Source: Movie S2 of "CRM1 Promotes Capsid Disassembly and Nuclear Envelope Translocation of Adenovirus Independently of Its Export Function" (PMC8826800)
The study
The authors infect human U2OS cells with adenovirus type 5 and ask what an intact nucleus and CRM1 contribute to the early steps of infection. Some cells receive leptomycin B (LMB), a CRM1 inhibitor.

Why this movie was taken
It shows a living cell that was arrested in mitosis with Colcemid (then washed out) and infected. By its number and place in the text it is the condition without LMB; the file itself carries no label. Four panels, identified from their appearance and the colours given in the paper, left to right: Alexa 594-labelled virus capsids; chromatin (H2B-tdiRFP); TAF-I GFP, a cellular protein that binds protein VII on incoming viral genomes, so discrete dots mark genomes above the general cell signal; and the merge (capsids red, chromatin blue, TAF-I green). Spinning-disk confocal, 100x objective, 7 planes 0.3 µm apart; methods give one stack every 5 s per channel. No clock or scale bar is visible; the movie's exact start time after infection is not stated.

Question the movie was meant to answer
In a mitotic cell, do TAF-I dots appear, and how do they lie and move relative to capsids and chromatin over time?

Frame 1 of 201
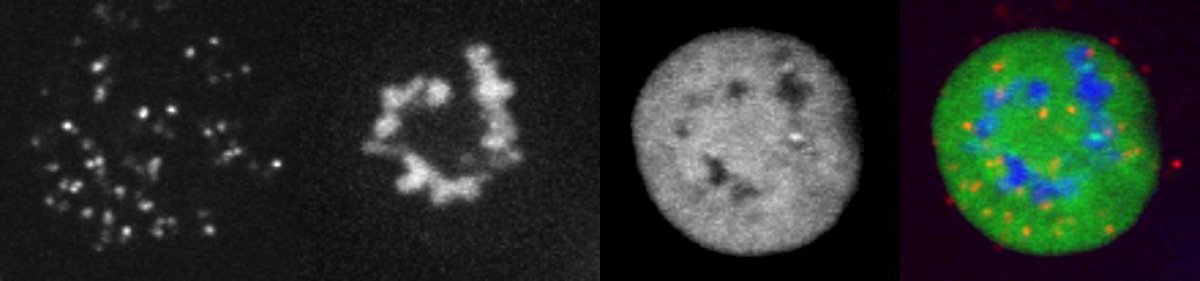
Adenovirus 5 normally escapes from endosomes, travels along microtubules with dynein, and docks at nuclear pores. There the capsid comes apart and the genome, packed with protein VII, is imported. In interphase cells, LMB stops capsids from docking and they collect near the centrosome instead (PMC5983873). Mitosis removes the nuclear envelope and its assembled pores, so this cell tests whether genomes can be exposed without an intact nucleus. TAF-I GFP is the reporter: it is normally mostly nuclear, and it gathers on protein VII once the genome becomes accessible.

The cell is in mitotic arrest or just leaving it. It is round, its condensed chromosomes form an irregular, broken ring like a prometaphase rosette, and no metaphase plate has formed. TAF-I fills the whole cell, as expected with the envelope gone, and is thinner where several chromosome masses exclude it. Dozens of capsids lie scattered through the cytoplasm, with a few at or beyond the cell edge, so many virions have probably entered. None of them carries a clear TAF-I dot.

One TAF-I dot stands out against the chromosomes on one side of the ring, with no capsid on it. It could be a genome that has left its capsid, but it could equally be a host TAF-I focus: a companion movie of a mitotic cell with an empty capsid panel, probably uninfected, shows similar dots on its chromosomes. TAF-I (SET) has been found at inner centromeres in mouse meiosis II (PMC3784508).

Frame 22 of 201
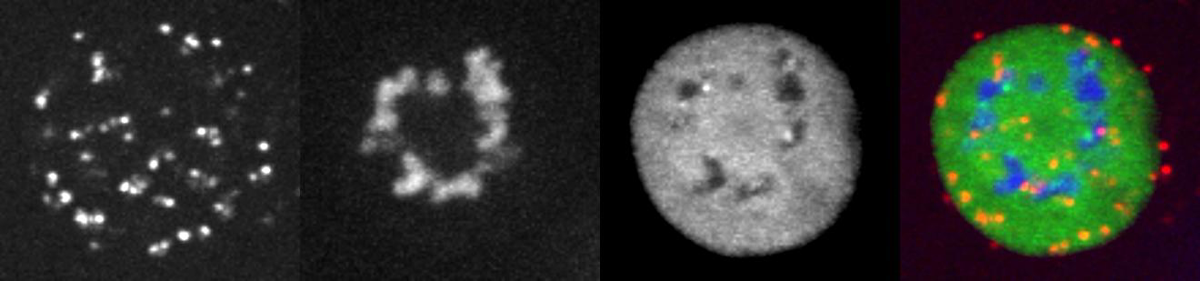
The cell stays in mitotic arrest while a second TAF-I dot settles against its chromosomes. The ring keeps its shape, with no congression or anaphase. The first dot stays against the same chromosome mass, which argues against noise. The second grows in over several frames on a chromosome mass across the ring and persists. A third, fainter one flickers on the chromosomes beside it. None of the three has a capsid on it. They may be genomes held on chromatin, or TAF-I's own mitotic foci, as in the companion cell without capsids; a focal change could also reveal dots already there.

Most capsids behave differently: they redistribute from one stack to the next, and only about one in twenty holds its place for five frames. Transport on microtubules regrowing after Colcemid wash-out is a likely cause, but these tracks are unlabelled. One capsid does stay beside the first dot, yet it keeps a gap of many particle widths, roughly a sixteenth of the cell's diameter, so the two are neighbours on the same chromosomes rather than one opened particle. Essentially no capsid in this interval carries TAF-I above the cell level, so genome exposure at capsids is not yet detectable.

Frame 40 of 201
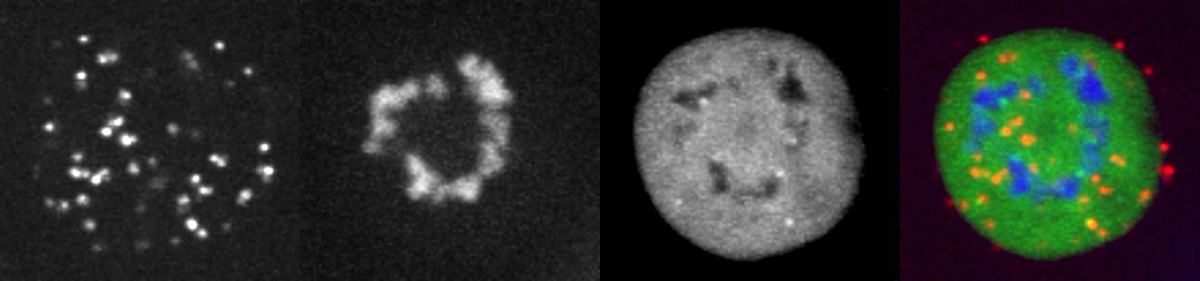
TAF-I now marks probable viral genomes on capsids out in the cytoplasm, the first such sites in this cell. Small dots appear near the cell periphery from about frame 24 and change position or number between samples. By the end, the brightest of them lies well away from chromosomes and overlaps a capsid. Partly opened particles still holding their protein VII genome would explain this. Bleed-through is unlikely, because many equally bright capsids have no dot, and only about 4% of capsids show TAF-I above the cell level.

The dots on chromosomes behave independently. The first has dimmed but remains in place, and the second, across the ring, stays as bright as any in the cell. Another becomes visible against the lower chromosomes. All lack capsids, so they could be host TAF-I foci as well as separated genomes. The capsid that kept its distance beside the first dot stays almost still and then fades in step with it, which a focal shift at that side of the ring would explain.

Other capsids keep redistributing. Some briefly line up in rows, which may be single fast particles caught in successive planes of one stack. The chromosome ring barely changes and shows no anaphase, so all this happens within mitosis.

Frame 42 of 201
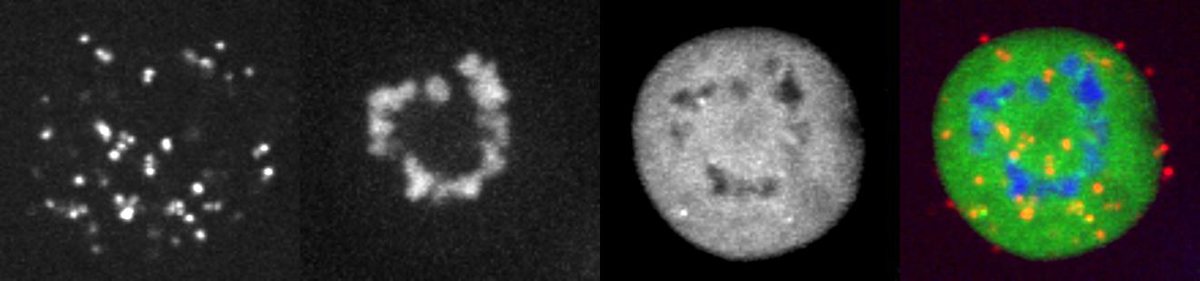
Two separate sites in the cytoplasm now pair a TAF-I dot with a capsid, which strengthens the case for particles that have opened but still hold, or lie beside, their protein VII genome. The site seen earlier stays together over these frames while its TAF-I dims, so it may be drifting out of the imaged planes. At the opposite periphery, a faint dot among capsids becomes the brightest in the cell, within about a particle's image of its nearest capsid. Fresh TAF-I binding or movement into focus could each explain that.

The capsid-free dots on chromosomes change less. The second dot, across the ring from the first, holds its place and brightness. The first is now hardly above the cell level, and the one on the lower chromosomes is fainter.

Interior capsids regroup from one frame to the next, lining up beside the chromosomes and then clustering, while those at one cell edge barely move. This points to active transport inside the cell, not whole-cell drift. The chromosomes remain arrested.

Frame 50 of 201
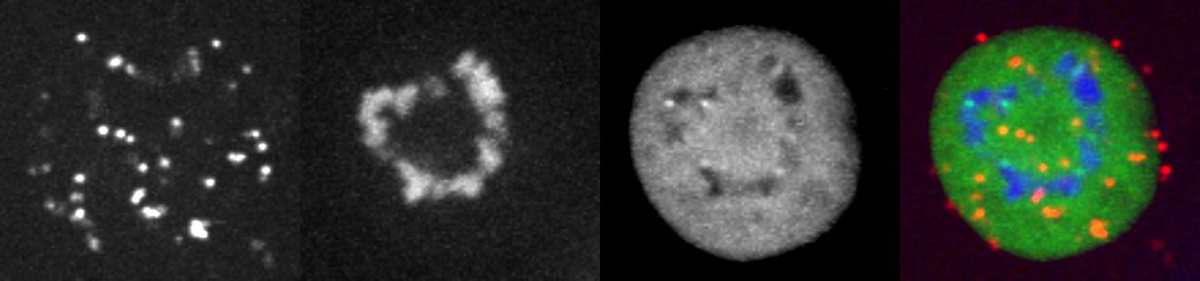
A third TAF-I dot becomes firmly established on the chromosomes next to the second one. It brightens over a few frames early in the interval, at a spot where a faint dot had flickered before, and holds its place beside the second dot to the end. Neither has a capsid on or near it. They could be genomes that left their shells and are held on chromatin, or TAF-I foci that the mitotic chromosomes carry anyway, as in the companion cell without capsids; no arrival was seen. The first dot, on the other side of the ring, stays close to the cell level.

The cytoplasmic TAF-I dots are the ones tied to capsids. The peripheral one stays with capsids for several frames, another briefly appears with a capsid near the opposite edge, and neither is clear by the end. Movement out of the imaged planes would explain this.

Three capsids inside the ring barely move while their neighbours redistribute, so some are probably anchored or paused. They carry no TAF-I. Some doublets may be single particles moving between planes. The chromosomes remain arrested.

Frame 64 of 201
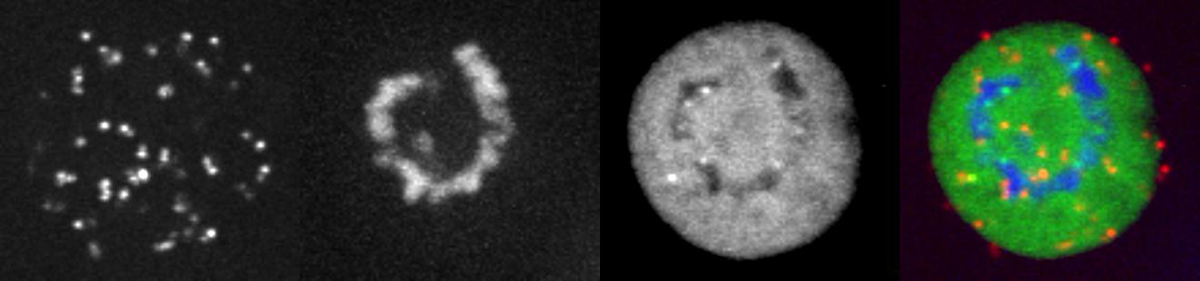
TAF-I dots without capsids now sit at several places on the chromosomes. Besides the pair across the ring, faint dots lie against the lower chromosomes and on the large upper mass, recurring in more than one sample and visible again at the end. One of the pair stays clear while its partner fades. Genomes captured by chromatin would look like this, but no arrival is seen, and the companion cell without capsids carries similar chromosomal dots, so their viral origin is unproven.

The dots on capsids are more telling. In the cytoplasm, a bright TAF-I dot stays with a capsid near the cell edge for several samples, then disappears. Another lights up on a capsid at a different edge. Such repeated pairing supports opened particles that still hold their genomes.

The three capsids inside the ring keep their spacing without TAF-I dots as others cluster beside them and disperse, so being stationary does not mean being uncoated. A chromosome mass comes into view inside the ring, probably by tilting or a focal shift, with no sign of anaphase.

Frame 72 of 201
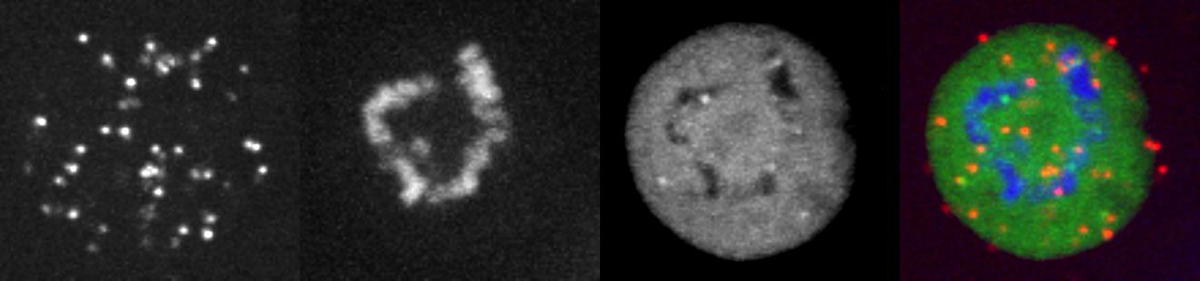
The chromosomal dots and the cytoplasmic particles continue to behave differently. The second TAF-I dot keeps its place on its chromosome mass throughout, and fainter dots on the large upper mass and on the lower chromosomes recur in most samples, all without capsids. Such steadiness fits anything fixed to chromosomes, a viral genome or a host TAF-I focus. In the cytoplasm, the peripheral TAF-I–capsid pair is lost after the first samples, another appears briefly near a different edge, and a dot with a capsid returns near the original site. This could be one opened particle moving through the imaged planes or several different ones.

Two bright capsids inside the ring, one with a dimmer companion, hardly move and lie close to the inner chromosome mass, so they may be anchored there or near a spindle pole. They still lack TAF-I dots. Their neighbours smear or form short rows, probably because they travel on microtubules while the planes are collected. The whole TAF-I signal falls by about a fifth at the last step while the other channels do not, so the shallow notch in the cell edge is probably its thin margin dropping from view. It is not evidence of cytokinesis, since the chromosomes show no anaphase.

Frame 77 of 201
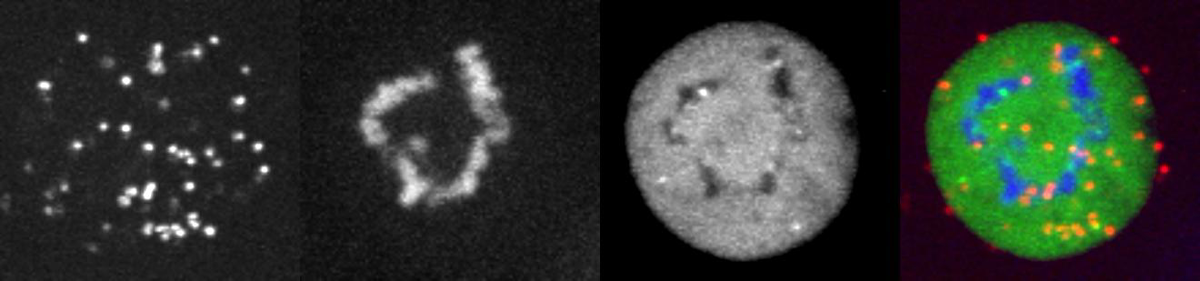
A capsid-free TAF-I dot on the lower chromosomes proves stable. It can be followed through every sample, and no capsid stays on it while others come and go nearby. The second dot, across the ring, also holds its place and is at its clearest. They may be genomes held at condensed chromosomes, but host TAF-I foci would behave the same way, so stability alone does not decide it.

Capsids keep regrouping rapidly. In the last stack a row of closely spaced spots appears in the lower cytoplasm that was not there one frame earlier, while others gather beside the lower chromosomes. The row may be several capsids, or one or two fast ones caught in successive planes; either points to directed travel, probably on regrowing microtubules. A TAF-I dot near that cell edge comes and goes, and at the end lies among the row, consistent with an opened particle moving with intact ones. Most spots in the row have no dot, so gathering together does not in itself expose genomes.

The paired capsids inside the ring stay put without TAF-I dots, and the chromosomes remain arrested.

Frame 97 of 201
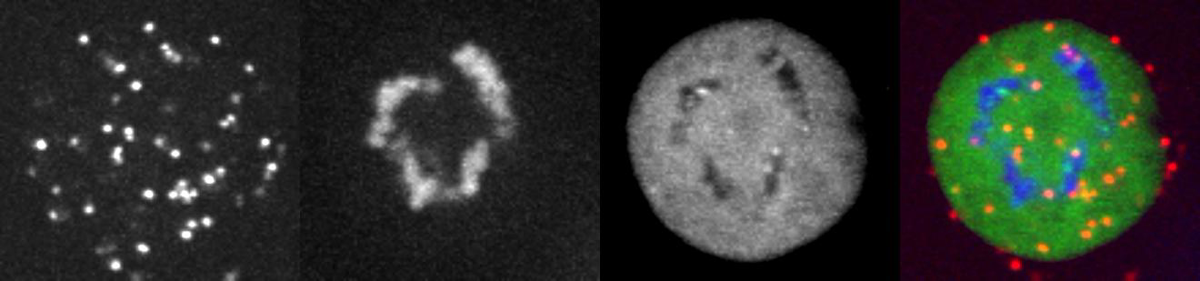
TAF-I begins to build up on capsids that were already held still, which is better evidence for genome exposure than any dot so far. One capsid at the lower chromosomes has kept its place since before this interval; TAF-I on it rises from about frame 83 to about a third above the cell level by the end, while its capsid signal hardly changes. The brighter capsid of the pair inside the ring shows a weaker rise. A slow increase on a steady capsid argues against bleed-through or a focal jump and fits a shell opening while its genome stays inside or beside it. A capsid beside the upper chromosome mass is also held.

Other capsids keep travelling. The row in the lower cytoplasm breaks up within one step, and similar rows form and vanish again, probably from particles moving on microtubules. Peripheral dots remain brief.

The second TAF-I dot keeps its place on its chromosomes without a capsid, and the capsid-free one on the lower chromosomes fades toward the cell level. The inner chromosome mass fades and the ring's gaps widen, probably through tilting or a focal shift; no plate or anaphase forms.

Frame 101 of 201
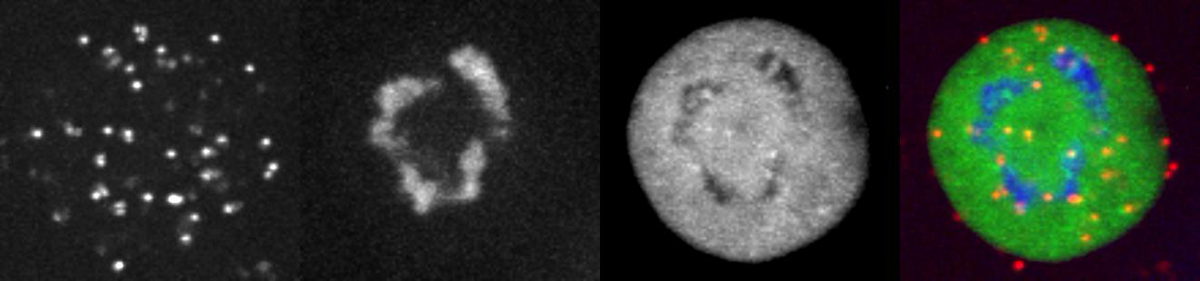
The opened particle against the chromosomes looks like a stable complex rather than a chance overlap. The TAF-I dot at one of the lower chromosome masses coincides with its capsid in every sample, dips at the end, and the two barely move. This genome is therefore probably still in or beside its shell, held at chromatin. What holds it is not visible; chromatin itself or a nearby stalled microtubule could do so.

The capsid group beside the lower chromosomes breaks up within one sample, leaving a bright, probably double capsid spot that stays put. By the end, other capsids gather beside the neighbouring chromosome mass. Motors on microtubules probably deliver and remove the mobile ones. The retained double spot and the capsid inside the ring show at most a faint TAF-I signal, and the anchored capsid at the upper mass shows none, so retention near chromatin does not ensure genome exposure.

The capsid-free second dot on the chromosomes dims through these frames and stays dim at the end, as the dot on the particle does; a shared focal shift is more likely than loss of TAF-I. The chromosomes remain arrested.

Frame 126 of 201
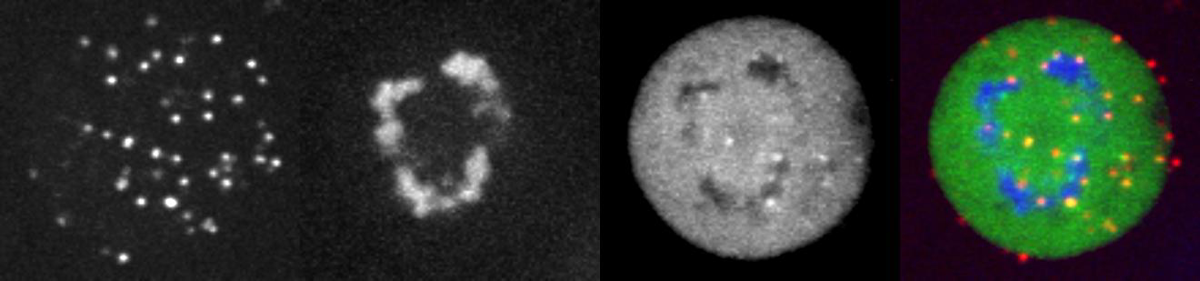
Genomes become exposed on more capsids, and the change is gradual. TAF-I on the brighter capsid of the pair inside the ring has grown from nothing to a clear dot over roughly frames 85–120, about 3 min, while its capsid signal did not rise. That capsid had stood still for minutes before. The double capsid spot at the lower chromosomes, in place for only a minute or two, also gains a dot, clear from about frame 110. A focal change or arrival of an already opened particle would alter the capsid signal or come suddenly, so slow opening at a fixed site, with TAF-I accumulating on protein VII, explains this best. Weaker TAF-I builds on other stationary capsids, including one at the upper mass. About a fifth of the capsids in the cell now carry TAF-I, against about one in twenty before.

The opened particle at the lower chromosomes still pairs with its capsid. Near the adjacent cell edge, several TAF-I dots appear among capsids in the second half, so exposure extends beyond chromatin. Their neighbours form a row, cluster and disperse, probably on microtubules. Overall, though, more capsids now hold their places.

The chromosome ring shifts shape, with one limb thinning, probably by tilting or refocusing; there is no anaphase.

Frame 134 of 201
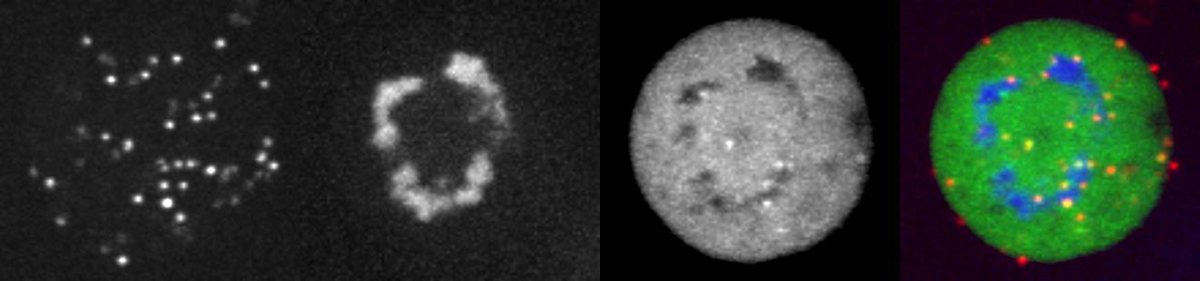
Two genomes stay exposed at their stationary particles: the TAF-I dots on the capsid inside the ring and on the double capsid spot at the lower chromosomes persist in every sample. This makes a passing particle or brief focal shift less likely, and favours capsids that have opened but remain with, or right beside, their protein VII genomes. TAF-I dots also recur along the adjacent chromosome limb, and more than one is visible there by the end. The dots near that cell edge become less distinct, probably because their particles move or leave the imaged planes.

Mobile capsids keep regrouping and, in the last samples, form a row that crosses this limb toward the cell edge, again suggesting travel on microtubules.

One lower chromosome mass broadens and a lobe of it separates inward over several samples, while the upper masses hold their shape. Local pulling by regrowing spindle microtubules is possible, though tilting could contribute; no plate or anaphase forms.

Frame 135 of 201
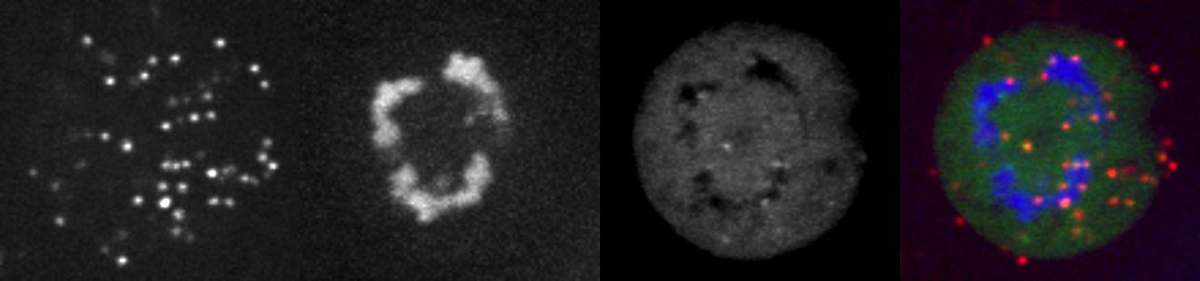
The whole TAF-I signal drops within a single step, but the bound TAF-I largely stays. The dots on the capsid inside the ring and on the double capsid spot keep their positions, as does the brighter dot on the adjacent lower limb, while a neighbouring one becomes indistinct. The capsid-free dot on the upper chromosome mass across the ring stays too. The displayed cell level falls by about 60%, yet these dots lose only about 15–40% of their own signal. Capsid and chromatin signals stay about as bright.

So sudden and even a loss, confined to one channel, is most simply a change in GFP illumination or display scaling, and should not be read as TAF-I leaving genomes. Gradual bleaching is too slow to explain it. Leakage of unbound TAF-I through a damaged membrane, sparing the bound pool, is possible. The cell also looks smaller and more deeply notched at one edge, but its thin margin may simply have dropped below visibility.

Most capsids hold position, with only local regrouping near the notched edge and lower chromosomes. The chromosomes remain arrested.

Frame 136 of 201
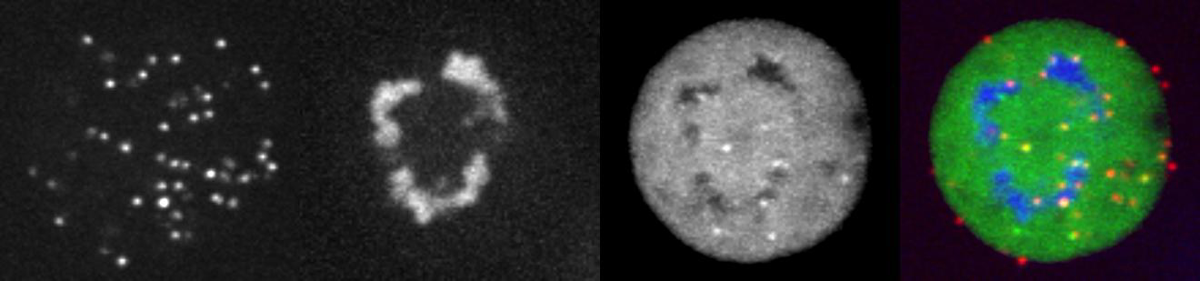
The TAF-I signal returns across the whole cell in one step, so no TAF-I was lost: leaked protein could not be replaced this fast. The previous drop was therefore a change in illumination or display, and the leakage I allowed for can be set aside. The cell is also still round and full-sized; most of the apparent shrinkage and notching was its margin falling below visibility, although one patch at that edge stays dim.

The exposed genomes come through unchanged. TAF-I dots remain on the capsid inside the ring and on the double capsid spot, and the lower limb again shows its neighbouring pair. The capsid-free dot on the upper chromosome mass across the ring, viral or not, is also still there. Others are clearer toward the cell edge: one overlaps a capsid, while another lies beside the lowest chromosomes without one. They were probably hidden by the dim signal, rather than newly exposed.

Capsids shift only locally, and the chromosomes remain arrested.

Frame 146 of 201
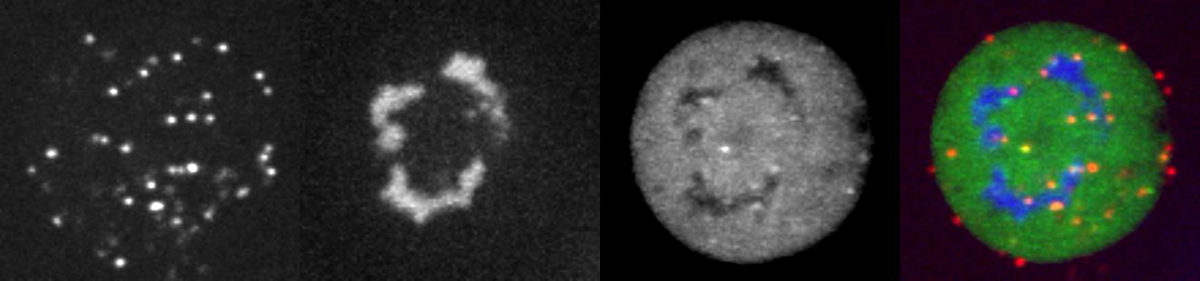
TAF-I at the exposed genomes divides into stable and changing signals. It stays strong on the stationary capsid inside the ring in every sample, so this opened particle still keeps its genome close. The capsid-free dot on the upper mass across the ring, whose origin is unknown, also persists. On the double capsid spot, TAF-I dims in the second half while the capsids stay bright and shift only slightly together. Dots along the lower limb fade a little too. Meanwhile the lower chromosomes join into a more continuous arc that excludes TAF-I more sharply, so tilting or refocusing probably explains much of this; partial loss of TAF-I or bleaching remains possible.

Near the lower cell edge, a TAF-I dot brightens with a capsid early, then disappears, probably as its particle leaves the planes. Mobile capsids, probably on microtubules, form a short row across the ring's upper side. A bright capsid gathers beside the limb's TAF-I dot without clearly gaining one, so proximity alone still does not expose a genome. The chromosomes show no anaphase.

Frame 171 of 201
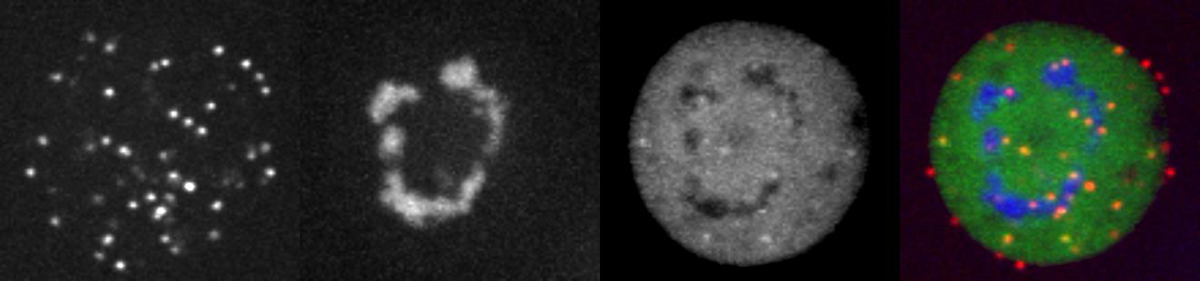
Exposed genomes change independently of one another. TAF-I on the stationary particle inside the ring weakens by about a third around frames 152–163 and then holds steady as a clear dot on its unchanged capsid. It may have lost some TAF-I or protein VII, or shifted slightly in depth; no departing dot is seen. The dots on the double capsid spot and at the tip of the lower limb stay level meanwhile, so general bleaching cannot explain that drop. The double spot's dot begins to falter only in the last few frames. The cell-wide TAF-I signal declines unevenly, with dips that recover within a frame or two, so it mixes bleaching with fluctuating illumination or display.

Exposure meanwhile continues elsewhere. A faint dot strengthens on the capsid beside the small chromosome mass, and another persists on a capsid along the ring's opposite inner side. By the end, several peripheral capsids carry dots too, so opening needs no chromatin contact. About three in ten capsids in the cell now show TAF-I.

Some capsids keep regrouping, but about four in ten hold their places over five frames, far more than early on. The chromosomes remain arrested.

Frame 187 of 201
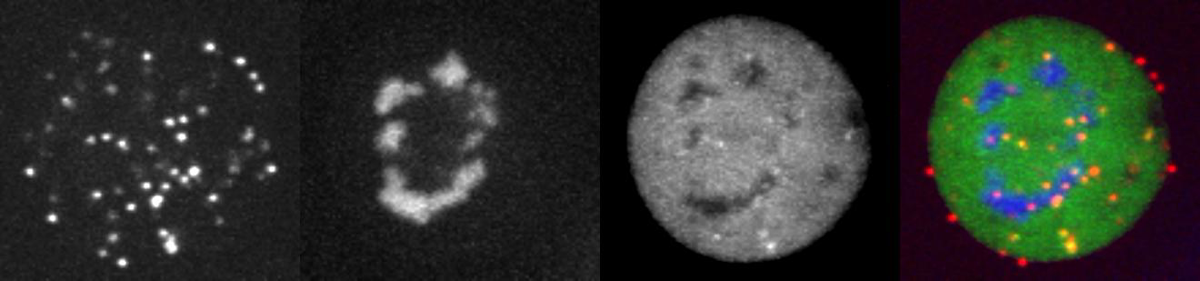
Two opened particles now part ways. On the double capsid spot at the lower chromosomes, TAF-I falls to less than half its earlier level within a few frames and recovers only slightly, while the capsids stay bright and resolve into two. A general focal shift should dim the capsids too, so this genome may have left, lost TAF-I or protein VII, or moved off with a small reorientation of the pair; no departing dot is seen. The stationary particle inside the ring, by contrast, keeps its TAF-I dot steadily on its capsid, so any loss there was only partial. Fainter dots also recur on its neighbour beside the small chromosome mass, on the opposite inner side and at the lower limb's tip, suggesting that several opened particles stay with their genomes.

Near the lower cell edge, TAF-I dots brighten among capsids in the second half, and by the end a strong one coincides with a tight capsid group. Microtubule transport could have gathered opened particles there, or more capsids may have opened. Capsids along the opposite outer margin barely move and stay without dots, perhaps because they never entered the cytoplasm.

The cell-wide TAF-I signal dips and then rises again, so its changes are not bleaching alone. The ring's thin limb fragments, with tilting or local chromosome movement both possible, but no anaphase follows.

